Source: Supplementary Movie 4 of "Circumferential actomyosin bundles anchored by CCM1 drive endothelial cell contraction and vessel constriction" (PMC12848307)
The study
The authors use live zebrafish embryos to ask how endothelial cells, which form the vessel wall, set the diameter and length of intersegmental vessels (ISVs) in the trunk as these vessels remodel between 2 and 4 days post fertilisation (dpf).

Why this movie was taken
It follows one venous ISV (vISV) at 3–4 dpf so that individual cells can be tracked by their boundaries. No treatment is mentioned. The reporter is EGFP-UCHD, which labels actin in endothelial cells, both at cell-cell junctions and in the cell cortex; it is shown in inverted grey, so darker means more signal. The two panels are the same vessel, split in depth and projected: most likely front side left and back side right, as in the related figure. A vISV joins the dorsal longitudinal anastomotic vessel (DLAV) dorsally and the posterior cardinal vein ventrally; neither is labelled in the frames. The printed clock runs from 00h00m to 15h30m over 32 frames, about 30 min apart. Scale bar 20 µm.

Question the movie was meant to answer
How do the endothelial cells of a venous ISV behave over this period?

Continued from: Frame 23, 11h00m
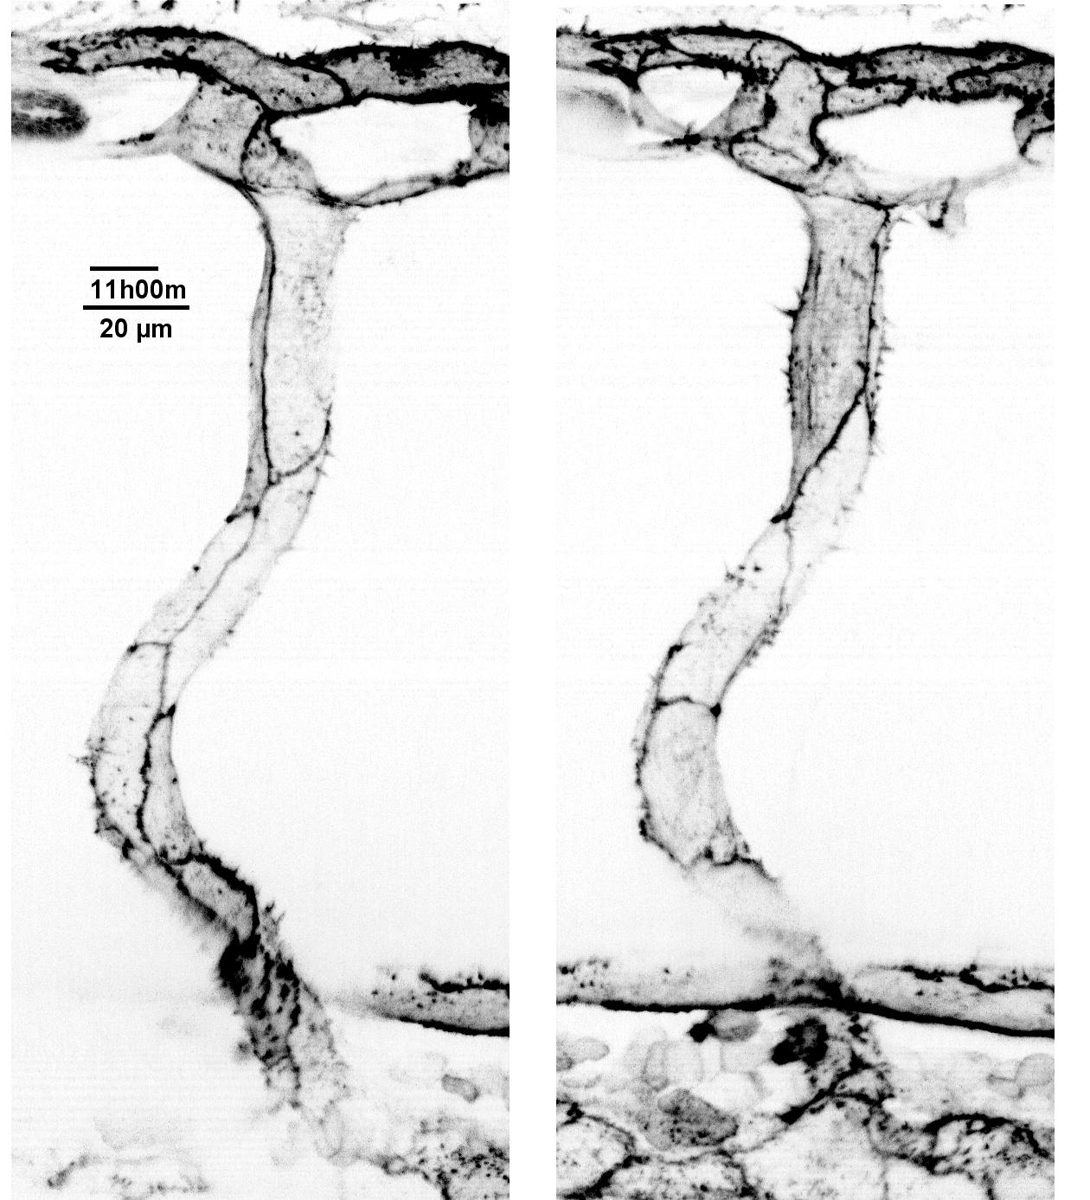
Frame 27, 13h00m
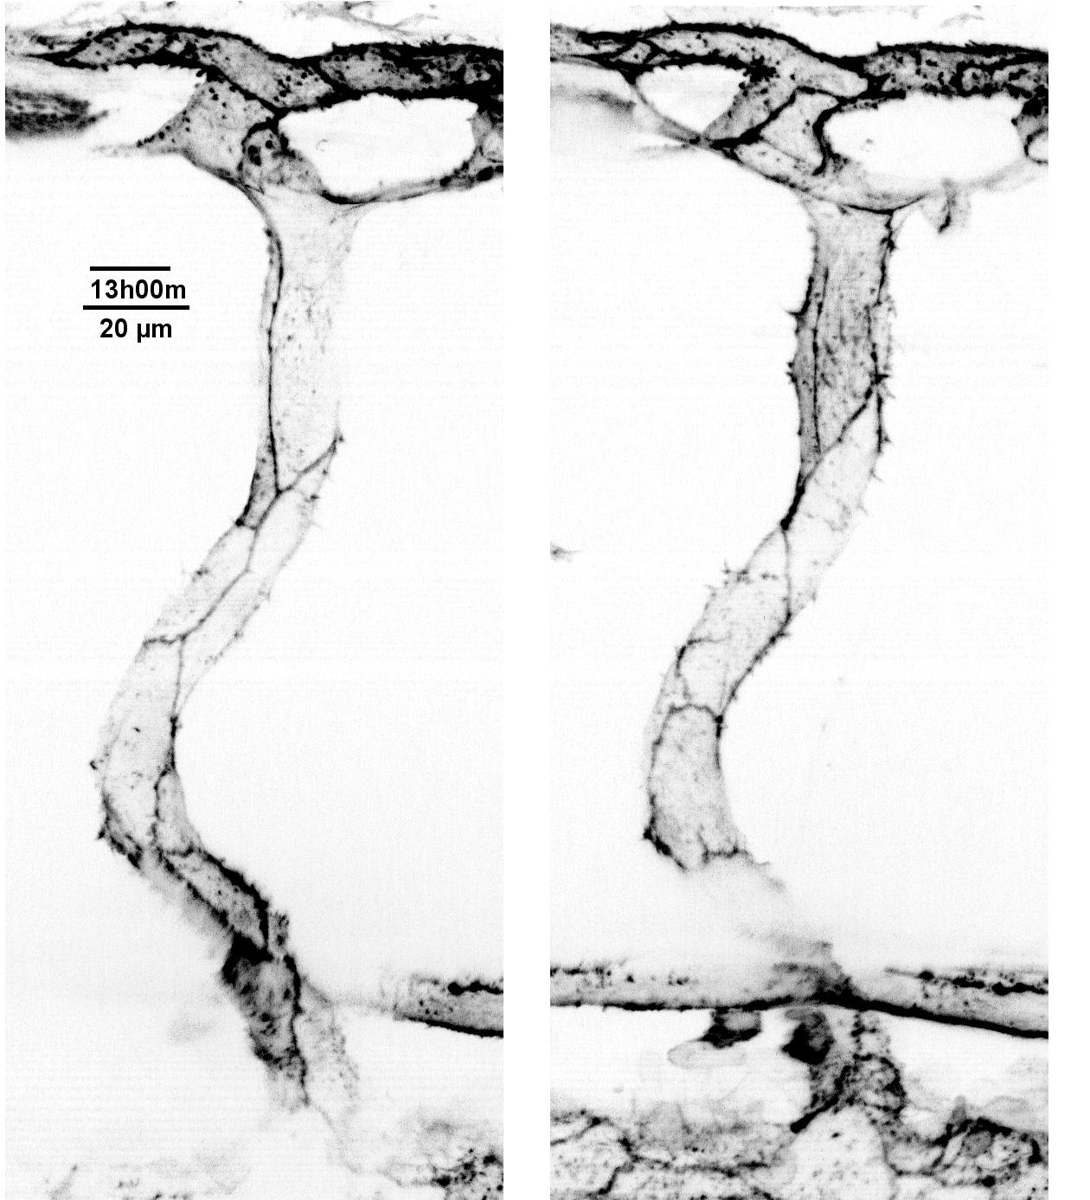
Activity resumes around the bend, now as exchange around the circumference rather than along the axis. The pale front-face bend cell gradually spreads both ways: toward the inner curve, where the darker wedge shrinks to a short remnant, and round the outer curve, where its back-face strip widens, most clearly by 12h00m. The back-face bend cell's dorsal border becomes arched but does not retreat. If the wedge is that same cell, it is losing area on both faces, perhaps by being overgrown or by contracting. Calibre barely changes, so the neighbour's gain probably compensates.

Further dorsally, the rounded junction between the daughters straightens into an oblique line, suggesting tension. The dark cell's lengthwise streaks now include one continuous line matching the front-face border, so at least that streak may be a junction showing through the depth split rather than an axial bundle.

At 12h30m a striped body lies within the vein and is gone by 13h00m, probably a labelled blood cell moving during the scan, consistent with an open lumen. Cells at the DLAV branch also rearrange their borders.

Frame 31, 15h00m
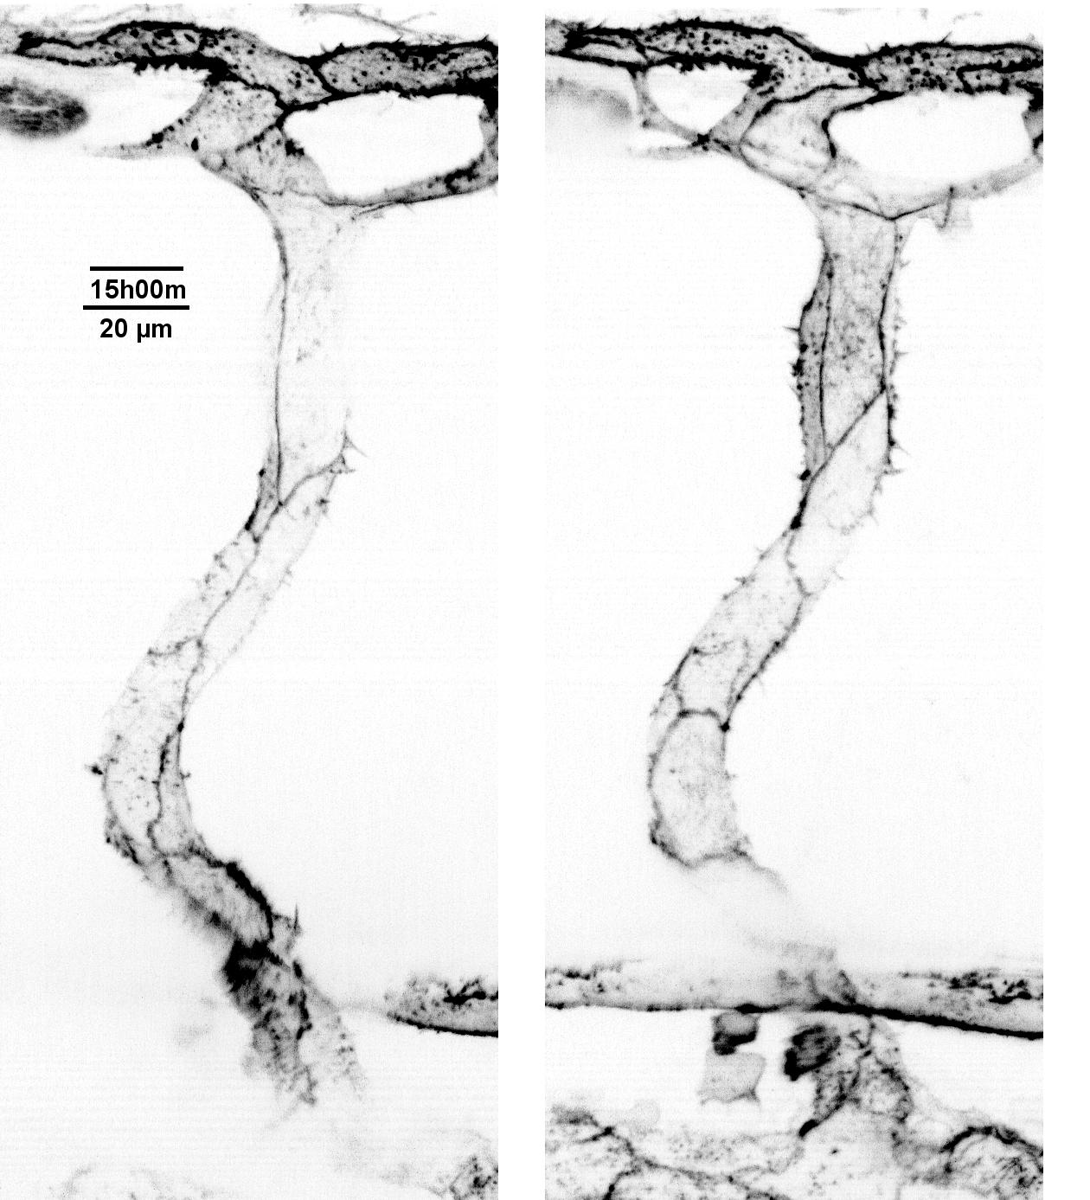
The cells at the bend swing back toward their earlier layout, so their exchange around the circumference is reversible. On the front face, the dark inner wedge lengthens dorsally again by roughly 8 µm, and the pale bend cell's border withdraws from the inner curve. This weakens my earlier idea that the wedge was being progressively overgrown or contracting. If the wedge is the back-face bend cell wrapped round, that cell regains area here while its back-face end borders stay nearly still. Shifting junctional tension or competing protrusions could drive this.

Further dorsally, the side neighbour takes back-face area from the ventral daughter, whose ventral end retreats about 4–5 µm behind a newly kinked border. The daughters' junction persists, and the dark cell's triangular front-face tail narrows.

Calibre barely changes, so territory moves between cells at nearly constant circumference. Transient striped bodies at 14h00–14h30 again suggest cells passing through an open lumen. Beneath the aorta, two dark cells stay near one place while paler ones come and go, so the dark pair is probably anchored.

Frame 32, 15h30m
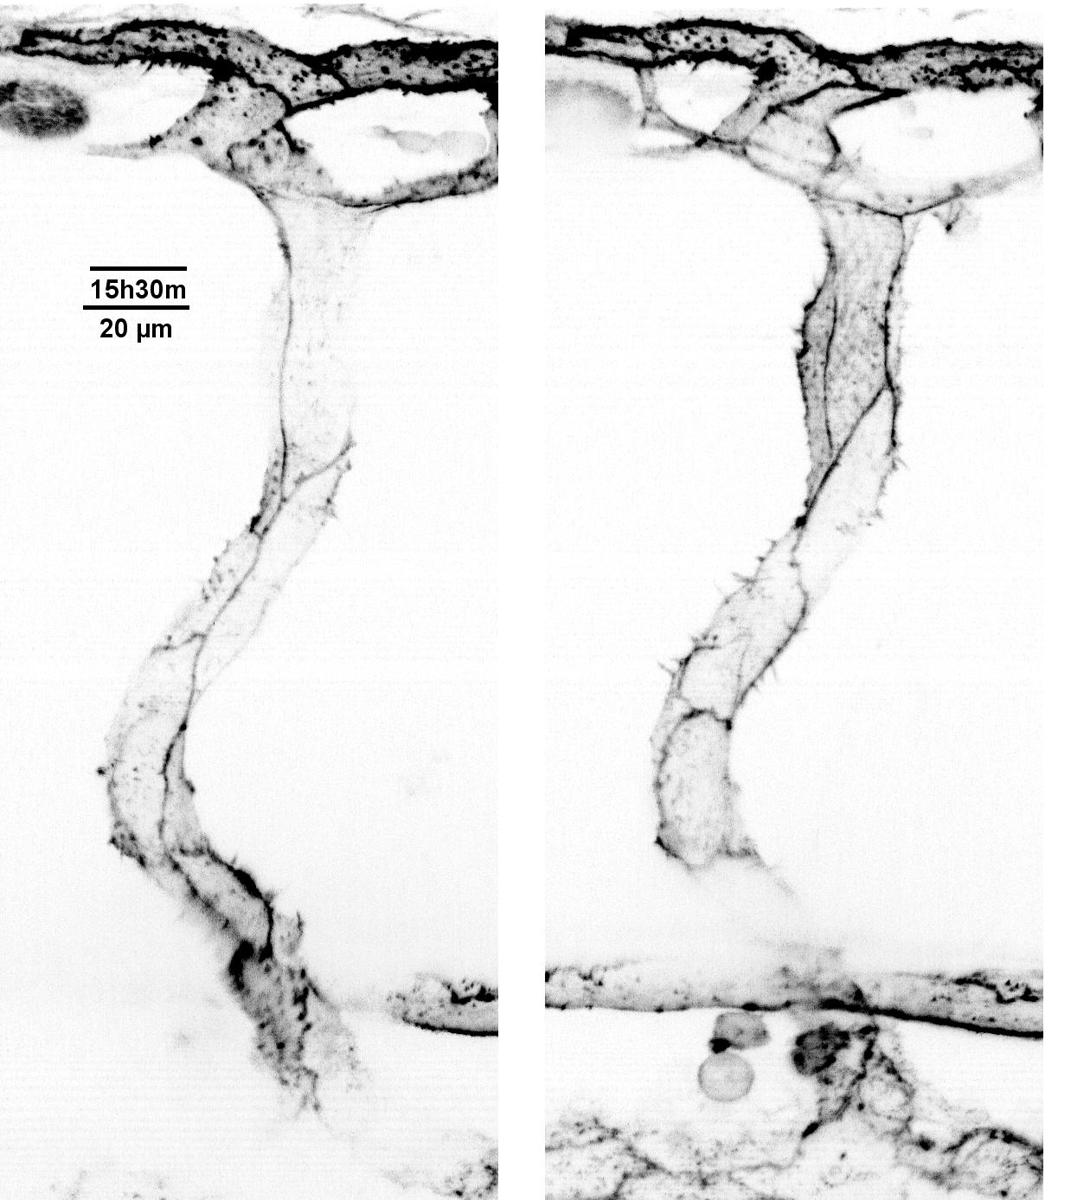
The cells at the bend now rotate their shared borders around the tube rather than along it. On the back face the bend cell narrows: its outer side border moves inward by roughly 1–3 µm, lengthening the strip probably held by the pale front-face cell, while its dorsal border stays put and arches. A lengthwise line also clears its inner edge. On the front face the inner wedge keeps the dorsal length it regained, so it does not simply gain and lose area in step with the back face.

The side neighbour bears longer spikes, suggesting renewed protrusion. The junctions left by both probable divisions and the dark cell's oblique border persist, and calibre is nearly unchanged in this step. Over 15.5 h, two probable divisions and repeated exchange of territory therefore leave the tube intact.

Beneath the aorta, an angular pale cell becomes a smooth disc touching one of the dark pair, which has itself paled. Such rounding favours a blood cell, though detached endothelium is possible.

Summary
This intersegmental vein is a multicellular tube whose endothelial cells share borders built on junctional and cortical actin, so they can reshape and shift without opening the wall. Two wall cells probably divided. In the dorsal half, an actin-dense pinch at 01h30m left end-to-end daughters by 03h00m. At the outer bend, a second cell's cortical signal rose sharply at 02h00m, and by 02h30m a transverse actin band split it. Both new junctions persisted to 15h30m. The back-face bend cell lost length dorsally, mostly by 03h00m and 09h00m, shrinking from about 45 to 27 µm as neighbours took its place. Cells also traded wall around the circumference, sometimes reversibly (11h00m–15h00m). Jagged bend junctions became smoother overall, though with relapses, and protrusive spikes came and went.

On the back face, the dorsal segment widened from about 11 to 15–17 µm, mostly between 03h00m and 11h00m, whereas the bend stayed near its starting width. Protrusion and junctional tension probably drive the exchanges, but neither was measured.

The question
The endothelial cells remain active within a lumenised vein: two probably divide (01h00m–03h00m), their daughters stay in the wall, and neighbours change shape and rearrange along and around the tube (03h00m–09h00m, 13h00m–15h30m). Borders move both dorsally and ventrally, so I see no uniform migration through the vessel, and no traced mid-vessel cell clearly leaves. Earlier in remodelling, venous cells are known to migrate against the flow and replace arterial ones (PMC6294260); this vein may be past that stage.

The movie answers the question partly. It shows these behaviours clearly, but only in one vein, without nuclei, and with both ends crowded or faint, so entry or exit there could be missed. It cannot show whether division or rearrangement causes the dorsal widening, or how flow contributes.

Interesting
1. The vein widens locally, near the first dorsal daughter and the dark cell, after the divisions rather than during them. The bend also gains a cell yet does not widen, so an added cell alone is not enough; local spreading around the tube may matter more. The widening is fairly certain, its cause is not. Cross-sections with a lumen dye and nuclear marker, plus blocking division, would test this.

2. A short, blunt stub persists beneath one dorsal branch on the back face throughout. It could be a stalled sprout or the remnant of a pruned connection. I am confident that it persists but unsure of its origin. Earlier imaging and a perfused dye would show whether it once connected or has a lumen.

3. Two actin-rich swellings in the aortic floor (until about 05h00m) are followed by two dark cells lingering just beneath the same sites (from about 08h00m). In zebrafish, blood progenitors bend out of the aortic floor within actin-rich rings into the space below (PMC6105311), so this could be a late case. A depth shift near 05h30m, resident perivascular or lymphatic cells, and detached endothelium are alternatives. My confidence is low. A runx1 or cd41 reporter with photoconversion of aortic endothelium would distinguish them.

